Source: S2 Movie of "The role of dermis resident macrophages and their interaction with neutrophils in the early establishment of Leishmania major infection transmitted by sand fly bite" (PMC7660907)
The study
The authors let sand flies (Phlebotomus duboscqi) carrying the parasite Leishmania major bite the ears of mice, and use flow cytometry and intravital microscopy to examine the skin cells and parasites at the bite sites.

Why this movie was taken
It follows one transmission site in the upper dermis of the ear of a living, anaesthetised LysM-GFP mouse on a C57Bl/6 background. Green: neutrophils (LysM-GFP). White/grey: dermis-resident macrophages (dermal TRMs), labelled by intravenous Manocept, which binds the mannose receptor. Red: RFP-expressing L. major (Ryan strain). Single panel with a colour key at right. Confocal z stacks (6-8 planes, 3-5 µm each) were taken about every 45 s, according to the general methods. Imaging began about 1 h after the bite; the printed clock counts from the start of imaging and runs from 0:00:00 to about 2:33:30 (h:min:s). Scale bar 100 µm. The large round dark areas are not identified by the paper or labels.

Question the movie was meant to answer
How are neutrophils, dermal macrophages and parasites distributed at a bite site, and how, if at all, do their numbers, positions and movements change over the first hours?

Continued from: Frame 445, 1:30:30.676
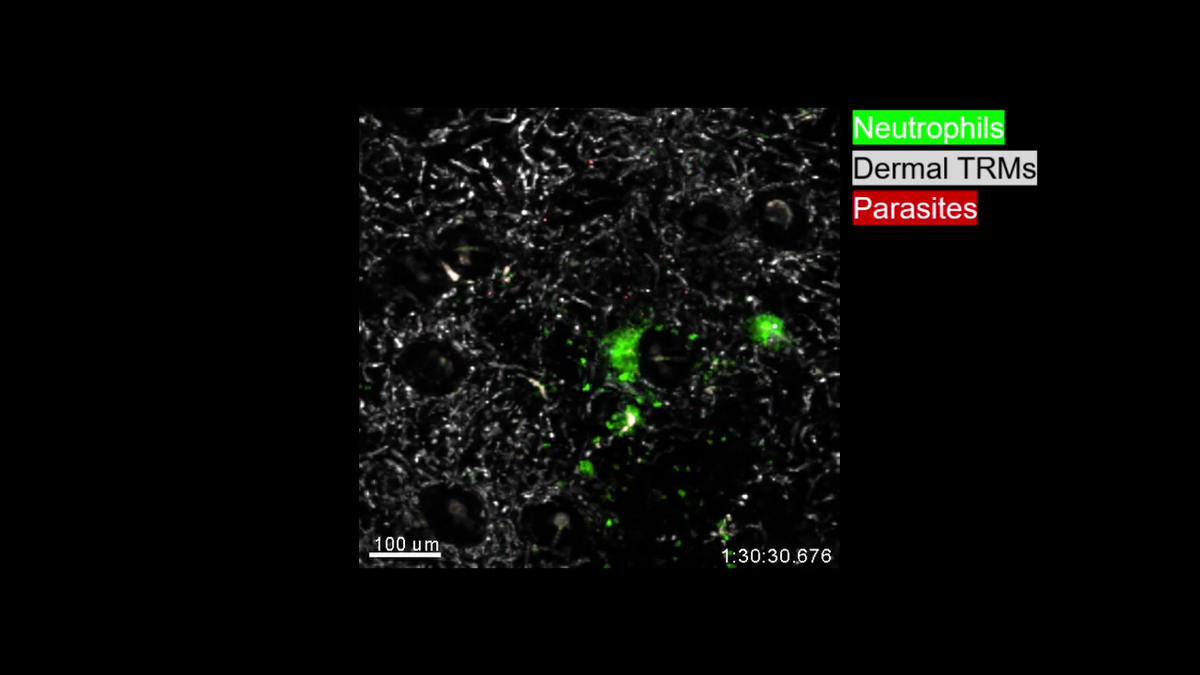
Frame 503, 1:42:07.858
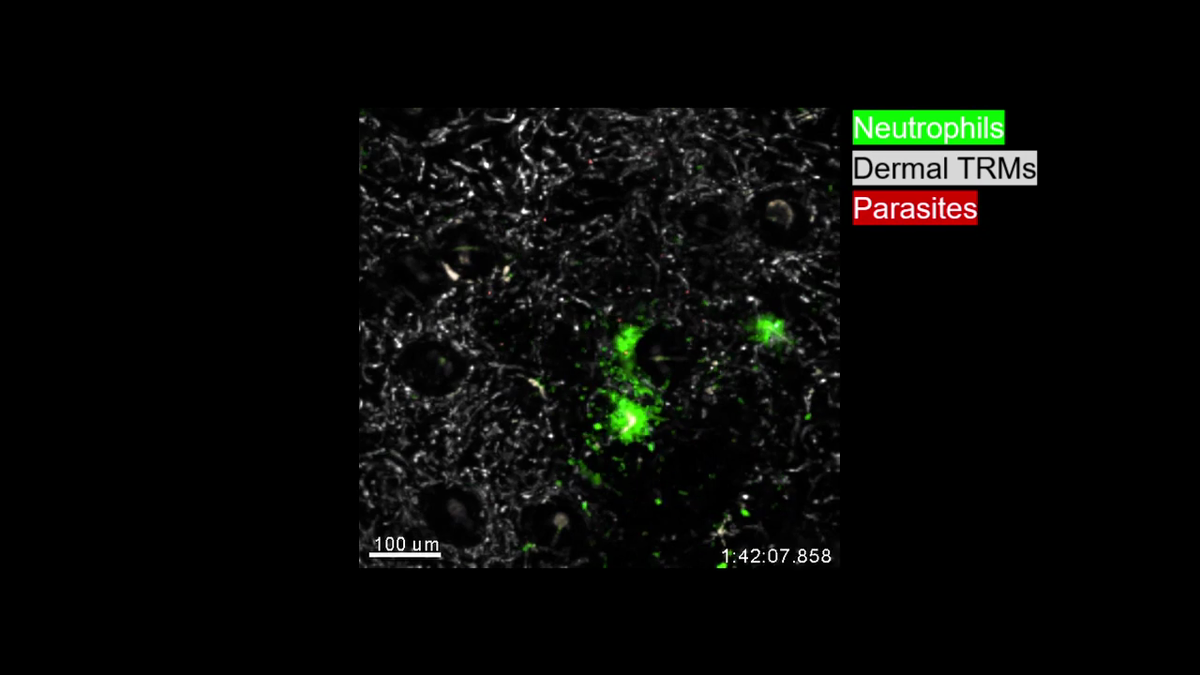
The neutrophils are now shifting their main gathering point from the follicle-side swarm to the multi-signal body at the sparse area's edge. From about 92 to 96 minutes, LysM-GFP cells spread from the first swarm and bridge the gap. The second swarm then grows fastest and its dense part reaches about 60 to 70 µm across by 102, while the first loses about a third of its area. This timing suggests cells are moving between swarms, though fresh arrivals or deaths could contribute. In other tissues, swarming neutrophils grow less sensitive to their own attractants (PMC8648768), which could weaken one centre while another grows.

The small nearby cluster loosens, but the deeper one keeps its size, so it is not being drained.

The RFP speck inside the first swarm stays near one place as neutrophils thin around it. If a neutrophil holds it, that cell has stopped and has not joined the transfer. Another speck, probably one seen outside the swarm at about 90 minutes, moves some 40 µm to the swarm's edge by 97, with little LysM-GFP overlap, so its carrier is unclear. No comparable parasite signal is resolved in the second swarm, so tissue damage may be its main cue. The macrophages hold their layout, even between the swarms.

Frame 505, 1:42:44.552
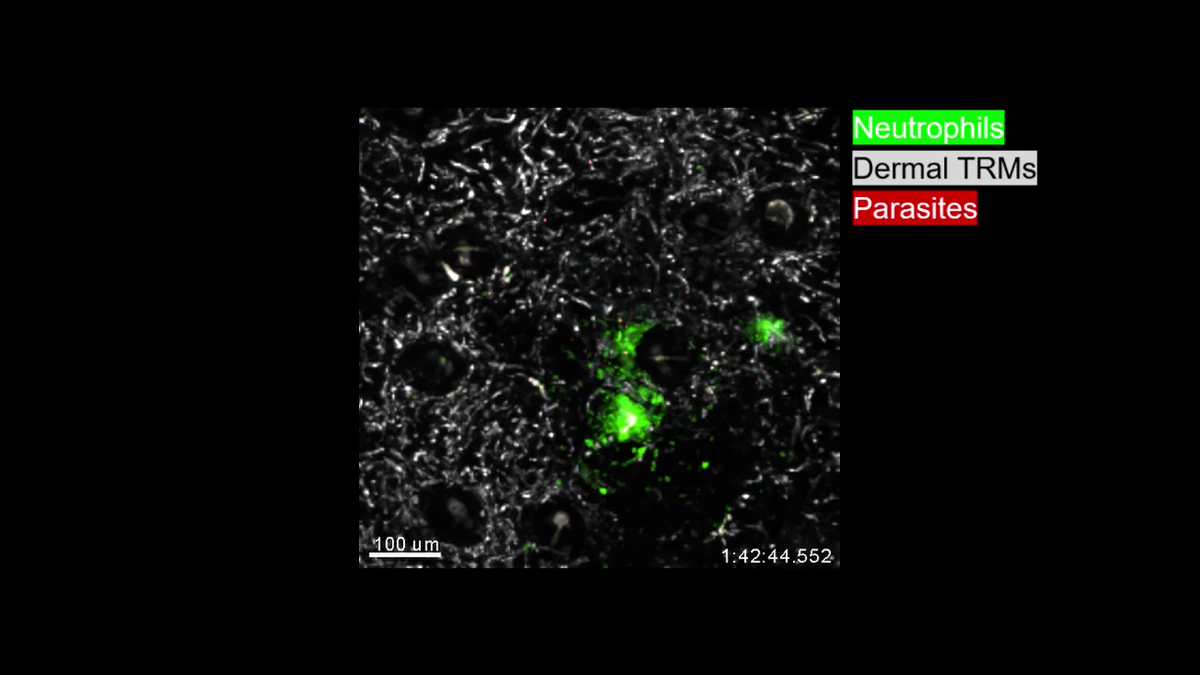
The neutrophils keep the second swarm anchored on its multi-signal body, but they have rearranged more than 37 seconds should allow. The macrophage mesh brightens across the whole field at once, by about 40%, which is too fast and widespread for receptor upregulation or recruitment. Its processes keep almost exactly the same pattern and positions, so, unlike at 51 minutes, the depth has hardly changed; a new imaging setting is likelier, perhaps after a pause the clock does not show.

The second swarm's dense core persists, while its area including loose cells rises by about a third, as much as it had been gaining in several minutes. LysM-GFP cells now show as an arc on the follicle-facing side and as stretched cells on the opposite side, in the sparse area. The stretched shapes fit crawling, but too many cells differ to say which are arriving or leaving.

The first swarm looks somewhat looser, in line with its earlier loss of cells, but an unknown interval makes this step unsafe for judging rates. Its RFP speck stays put, as do the macrophage processes between the swarms, now clearer with neutrophils on both sides. The deeper cluster is slightly smaller.

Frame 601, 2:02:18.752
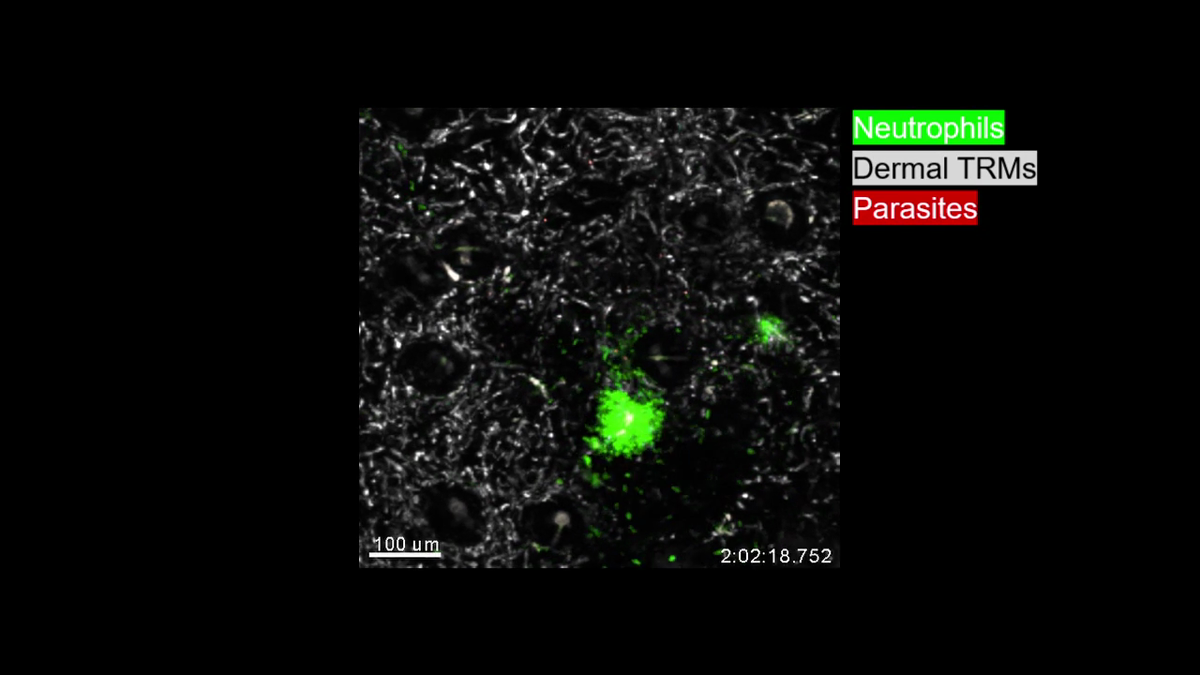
The neutrophils have committed to the second swarm, which becomes the dominant structure at the bite site as the first dissolves. Around the multi-signal body, LysM-GFP cells fill in the loose margin by about 1:52, then spread more slowly outward, to roughly 100 µm across by 2:02. A centre this fixed suggests a lasting cue, probably damaged tissue or dying neutrophils. In mouse ear laser wounds, LTB4 and integrins support such tight clustering.

Beside the follicle, the first swarm shrinks throughout and by about 1:55 is breaking into scattered cells, with many remaining on the side facing the second swarm. This strengthens the case for transfer between swarms, though death or exit could contribute. Single cells in the sparse area also become fewer, and some may have joined.

One RFP speck stays within a few micrometres as its neutrophils disperse, so a parasite alone does not hold a swarm. Another at the swarm's edge keeps shifting, by 10 to 25 µm at a time between about 1:44 and 1:55, and overlaps strong LysM-GFP signal at 1:46; a neutrophil probably carries it, although two specks could be confused. The deeper cluster persists, somewhat smaller. The macrophages keep their layout, even at the swarm's edge, while a few neutrophils appear in distant mesh.

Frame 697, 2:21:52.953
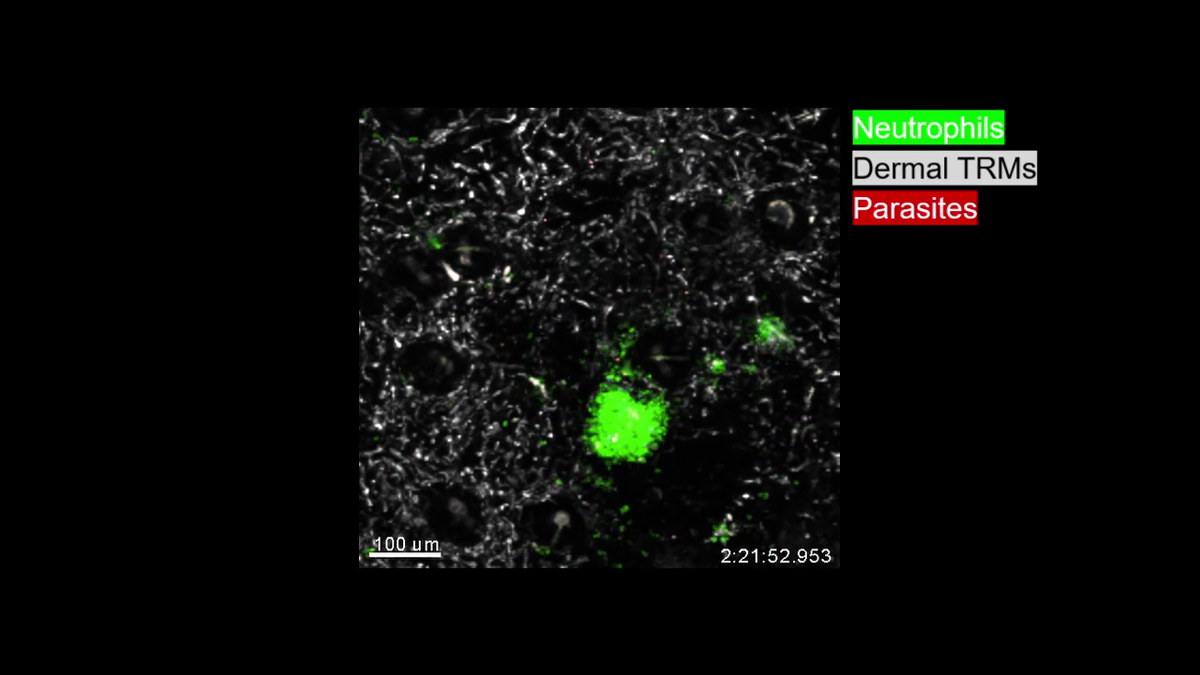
The neutrophils are consolidating the dominant swarm more than enlarging it. By about 2:12, LysM-GFP cells have filled in its ragged margin on the sparse-area side, where loose cells had lain; afterwards the swarm grows only slowly, at about 110 µm across. Single cells in the sparse area become fewer, so the swarm has probably taken in some neighbours. Desensitisation to swarm attractants, which arrests clustered neutrophils and limits swarms in other tissues (PMC8648768), could also slow it.

The multi-signal body at the core becomes less distinct and a second bright spot shows nearer the edge, perhaps because cells cover one and expose another; neither is identified.

Elsewhere, a small cluster forms around a multi-signal body across the central follicle from about 2:12, so local cues still attract some cells. The deeper cluster persists. Beside the follicle, the long-standing RFP speck drifts about 10 to 15 µm among scattered neutrophils, and from about 2:12 a second speck shows between the old and new swarms, overlapping LysM-GFP signal and shifting by several micrometres. Slow movement with neutrophils fits parasites held by sluggish cells, but uptake is unresolved. The macrophages keep their layout.

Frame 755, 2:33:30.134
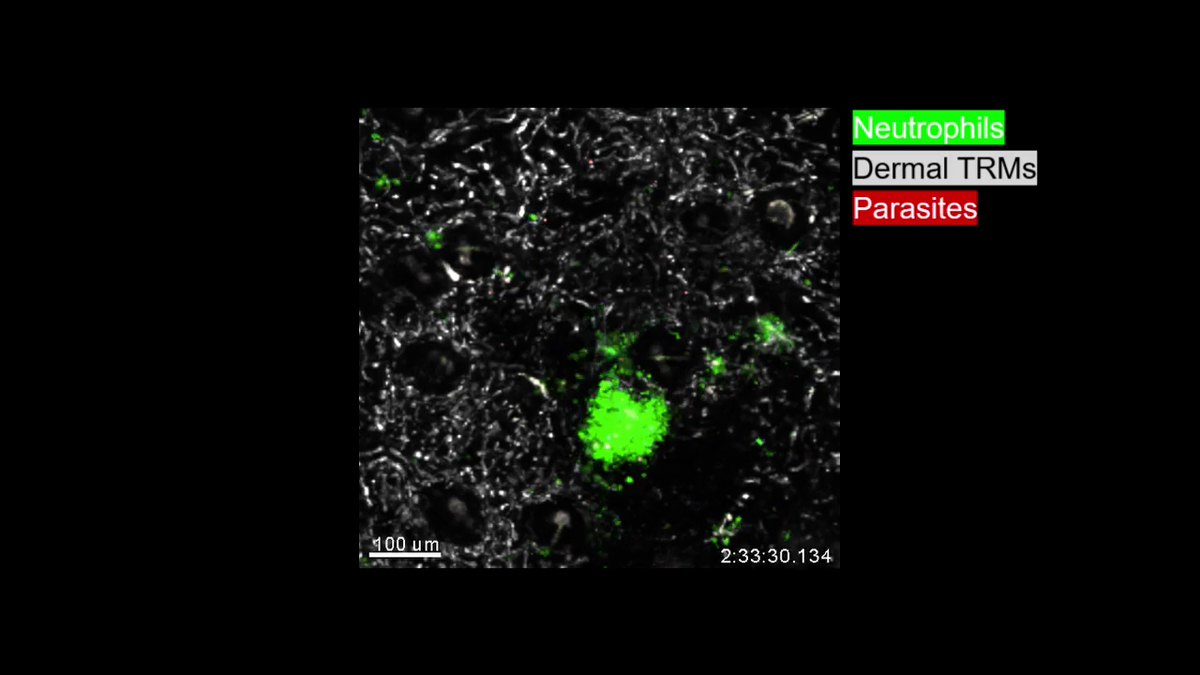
The neutrophils resume slow growth of the dominant swarm, which is still anchored at the same site. It gains about 13% in area over this interval, from about 112 to 120 µm across, so arrivals still exceed losses and it has not reached a plateau. Its LysM-GFP margin keeps changing: the follicle-facing lobe extends, while cells trail from the opposite side at about 2:31 and appear as separate bodies by 2:33. Exchange inside the packed core cannot be tracked.

Neutrophils thicken again between the swarm and the follicle, without rebuilding the first swarm. The brightest RFP speck there shifts about 10 µm toward the swarm by 2:29, then partly back, and becomes hard to see among diffuse LysM-GFP signal. A neutrophil may have moved, covered or engulfed it, but a depth change would look similar.

A few neutrophils also gather in distant mesh, and the smaller clusters persist, so recruitment continues elsewhere. The macrophages keep their layout: over these hours, neutrophils reorganised the site while resident cells largely stayed put.

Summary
After the bite, neutrophils respond by moving and gathering, while resident macrophages form a largely fixed mesh. At 0:00, about an hour after feeding, few LysM-GFP neutrophils were present. By 0:20 they had formed small groups, including a row beside the central presumed follicle, perhaps along a vessel or matrix track. They then spread, lined the follicle's wall by 1:10, and by 1:30 had formed a swarm there.

A second swarm grew around a multi-signal body that was a small spot by 0:20 and enlarged from about 1:03. It overtook the first by 1:42, reached about 110 µm across by 2:12 and still grew slowly to about 120 µm by 2:33, while the first dispersed. Known swarms amplify themselves through LTB4, which probably applies here but was not measured.

Manocept-labelled macrophages kept their layout wherever they could be followed. Parasites far from neutrophils stayed put, but some beside the follicle moved with neutrophils. The field-wide macrophage brightening at 0:51 (new depth and setting) and 1:42 (mainly a new setting) probably marks restarts of imaging, so counts and rates across those steps are unsafe, and the clock may omit pauses.

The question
The movie answers this partly. It is clear for neutrophils: they go from sparse (0:00) to small groups (0:20), scattered cells and clusters (1:10), two swarms (1:30) and one dominant swarm (1:42 to 2:33), plus a persistent smaller cluster. Macrophages begin dense, except in one sparse area, and neither move nor accumulate visibly; their label fades within runs, probably by bleaching, and those beneath the swarm cannot be judged. Parasites are few and scattered. A faint one gains LysM-GFP overlap and moves at about 0:15, and the brightest travels about 45 µm into the first swarm at 1:15 to 1:23, overlapping a neutrophil, while its neighbour stays still. The largest swarm has no resolved parasites at its centre. Uptake, true parasite numbers and the route of neutrophil entry remain unresolved, and this is one site without an unbitten control.

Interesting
1. The dominant swarm centres on a multi-signal body that enlarges before the swarm forms, after neutrophils first touch it. It could be dying cells, debris or a hair fragment, and damage from imaging itself is possible. I am confident of the association, but unsure of its identity or whether it triggers the swarm. Spectral imaging, a death dye, an unbitten site imaged identically and a sterile focal injury would test this.

2. A parasite fixed for over an hour sets off at crawling pace once a neutrophil covers it. In a 3-hour site filmed for the same study, parasites marked as colocalised with neutrophils have long tracks, while others look static. I am fairly confident of carriage, less of engulfment; faster, finer stacks with a neutrophil membrane label would decide.

3. The follicle-side swarm shrinks as its neighbour grows, while a parasite speck remains behind. Neutrophils may transfer toward a stronger cue. I am moderately confident; death or exit could contribute. Photoconverting neutrophils in the first swarm, with and without LTB4-receptor blockade, would test it.

4. Macrophages do not visibly cloak the damage, and curved processes at the swarm site, clear at 0:20, are hard to trace after the depth change at 0:51 and hidden by 2:33. They could be displaced, lost or simply out of focus or masked. My confidence in loss is low. A genetic macrophage reporter, deeper stacks and neutrophil depletion would help.

